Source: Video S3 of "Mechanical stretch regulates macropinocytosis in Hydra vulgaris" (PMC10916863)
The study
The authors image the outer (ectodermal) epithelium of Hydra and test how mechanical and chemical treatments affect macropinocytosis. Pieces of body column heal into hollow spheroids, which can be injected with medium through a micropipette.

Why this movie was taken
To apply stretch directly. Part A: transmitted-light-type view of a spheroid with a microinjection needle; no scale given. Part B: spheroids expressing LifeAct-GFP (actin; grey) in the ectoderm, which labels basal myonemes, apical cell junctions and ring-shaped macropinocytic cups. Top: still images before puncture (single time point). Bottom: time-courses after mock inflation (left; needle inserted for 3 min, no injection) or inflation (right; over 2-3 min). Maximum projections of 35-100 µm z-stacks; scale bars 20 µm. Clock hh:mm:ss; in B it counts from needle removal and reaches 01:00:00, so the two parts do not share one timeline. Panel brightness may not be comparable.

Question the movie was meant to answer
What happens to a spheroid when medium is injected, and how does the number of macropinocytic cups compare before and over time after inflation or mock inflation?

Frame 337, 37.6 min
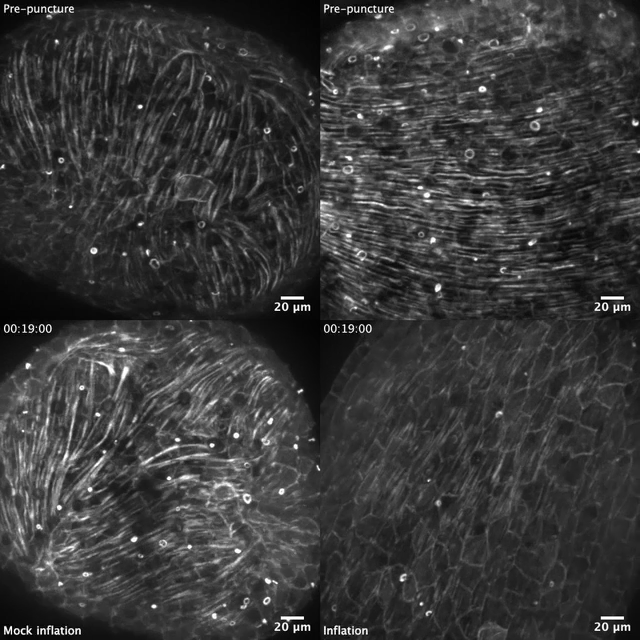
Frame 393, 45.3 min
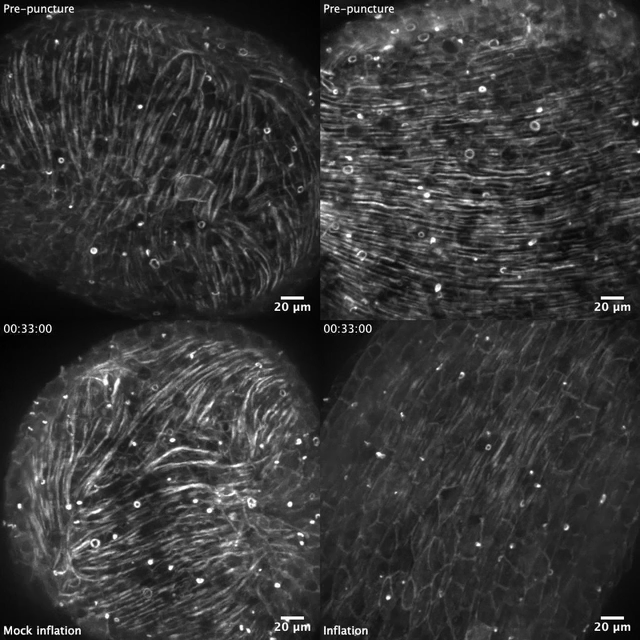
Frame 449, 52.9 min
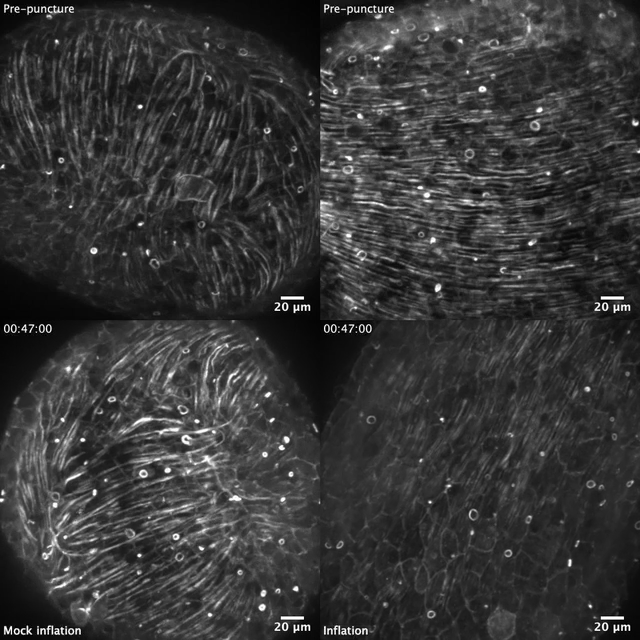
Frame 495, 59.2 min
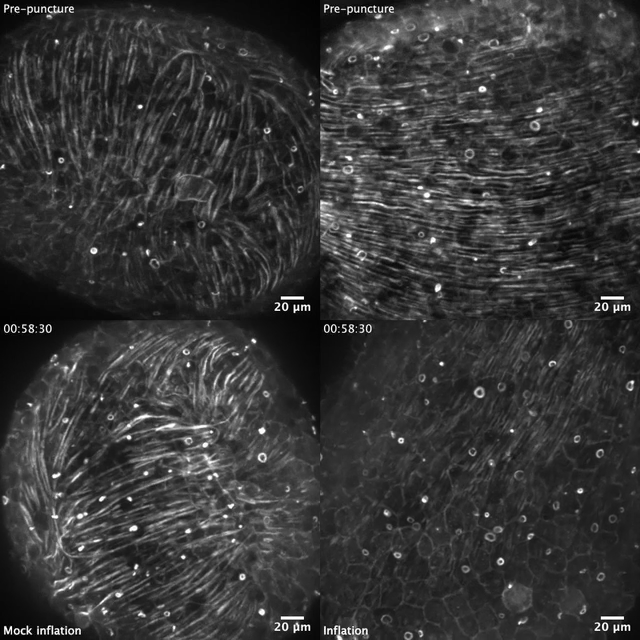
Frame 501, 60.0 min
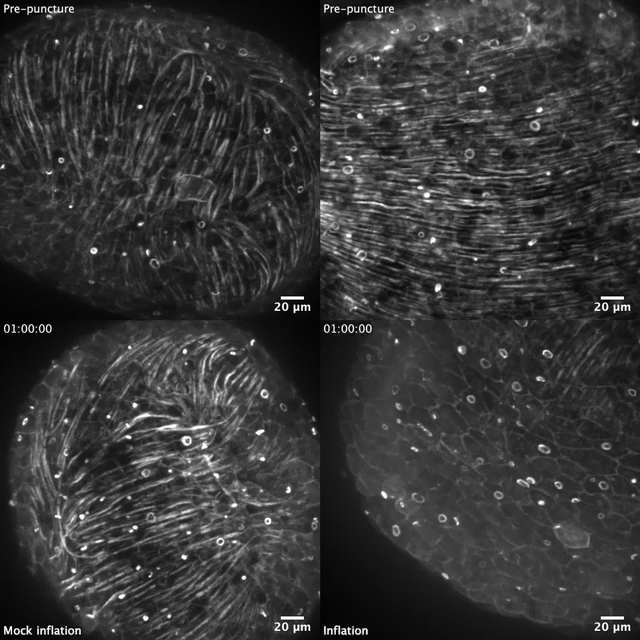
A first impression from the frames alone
Cups return while the stretched cells still look broad. Seen: cup number climbs from a handful to about forty while cells stay broad, myonemes stay thin and the landmark cell keeps its apparent size. Inference: cells may adapt to sustained stretch by adding apical membrane, relaxing the cortex or letting a stretch signal fade, instead of simply waiting for deflation. Against this, the authors' separate calcium-reporter spheroid returns to about its starting outline within roughly 25 min, so a shrinkage too small to see here remains a real alternative. Lumen size and tension are not measured in Part B.

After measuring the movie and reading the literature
Cups return without visible leftover cell stretch
In one inflated ball of Hydra tissue the fluid-drinking cups come back over an hour, but the cells sampled from 6 minutes onward were no larger than before inflation, so the idea that cups return while cells are still stretched is not supported.

What could not be tested comes first. No cells were followed from before inflation through peak stretch to recovery, pressure and tension are unmeasured, and there is one inflated spheroid.

When a Hydra spheroid is inflated, the actin cups that swallow medium nearly vanish, then return. The first reader saw them return while cells still looked broad and proposed adaptation to lasting stretch.

The return is real. In one patch of tissue followed through time, cups rise from 2-6 at 9-20 min to 25 at 58 min. Part of this could be a general rise with time, since mock counts also grow about 1.8-fold.

Constant cell size is nearly right. Patch area falls only about 5-10% between the early and late periods, and imposed shrinkage was recovered to about one point. The fall is not smooth: none is seen between 9 and 28 min, and after 34 min area is flat while cups double. That counts against a simple step-by-step link with deflation. Meanwhile the cells round up from a strain ratio of 1.5 to 1.0, but shape is unrelated to cup number over the series.

Are these cells still stretched? I traced them. Before puncture, 18 cells averaged 439 um2; recovered, 18 cells averaged 386; at 6 min, 24 cells averaged 337; at 58 min, 8 cells averaged 349. None of the three later samples is larger than before. They come from different patches and were traced by hand, unblinded, so I claim only that leftover enlargement is not seen. The authors' calcium spheroid argues for caution: its outline was still about 20% enlarged at 15 min and back by about 29 min.

Adaptation to sustained stretch is therefore not supported, though not excluded. The reverse, suppression outlasting stretch, is open: cups are fewest at 9-20 min, after cells at 6 min already looked unenlarged and when bulk calcium in the authors' traces is near its floor. That is inference.

The paper already reports the return, ties it to gradual deflation and plots it for three preparations; its model says relaxation restores uptake. It gives no area trace for these spheroids. One discrepancy matters: the inflated panel labelled 00:15:00 in Fig 3B matches the movie at 44-45 min, and not at 15 min, where cups are scarce, while the mock panel does match 15 min. Label or clock is wrong.

Seen: cup return, small area loss, rounding, no enlarged sample, mismatch. Untested: cause, early leakage, lag. A clamped-pressure experiment with tracked cells would decide.

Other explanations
1) Lag: suppression outlasts the stretch, about 25%. For: cups are at their minimum at 9-20 min although cells traced at 6 min are not enlarged; bulk calcium in the authors' inflated spheroids is near its floor by about 7 min (Fig 4D), so it would not be simple lasting calcium. Against: different patches, one spheroid, hand tracing.
2) Adaptation to SUSTAINED stretch (added membrane, softened cortex), about 10%. For: late area flat while cups double; the GCaMP spheroid is still enlarged at 15 min. Against: no enlarged sample found. Needs clamped pressure; cannot be run here.
3) General rise of cups with time after handling, about 5% as the main cause. For: mock rises about 1.8-fold and the paper reports rising cups in cut columns. Against: the inflated patch rises about 5-fold or more from a depletion absent in mock.
4) Shape or contraction change frees cups, about 3%. Against: cells were nearly isotropic (1.1-1.2) when cups were fewest; rho cups vs shape -0.02.
5) Focus, drift or display artefact, about 2%. Against: patch-restricted count, resolved rings, slow background change (49.7 to 46.6); the refocus after frame 495 was excluded.
Note: rho cups vs area is -0.87 and cups vs time +0.89; shared trends in one series, so neither proves cause.

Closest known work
PMC10916863 (opened, source): same spheroid, same loss and return, attributed to deflation. Left as new: a tracked area and shape series beside cup counts, no sample above pre-puncture size, and the figure/movie time mismatch.
PMC11925399 (opened, passages): transient myoneme-driven cell stretching and lumen-releasing ruptures in Hydra spheroids; fits the shape change; no cups in the passages read.
PMC8664257, PMC12358849 (not opened, abstract openings): stretch in Hydra spheroids and aggregates, no cup data shown.
PMC9045820 (not opened, abstract opening): yeast adapt endocytosis and exocytosis after acute tension rise; general idea, other organism.

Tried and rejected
Uninterrupted flow across the 21-23 min contraction: residuals 8-9 px, replaced by a landmark-bridged registration. Speckled-cell segmentation: no output. Cups vs shape: no relation. Cup lifetime as a clock test: inconclusive. My first title, that cells have "largely relaxed", was narrowed because relaxation from the peak was not followed in the same cells. Searches found no direct Hydra precedent beyond the source.

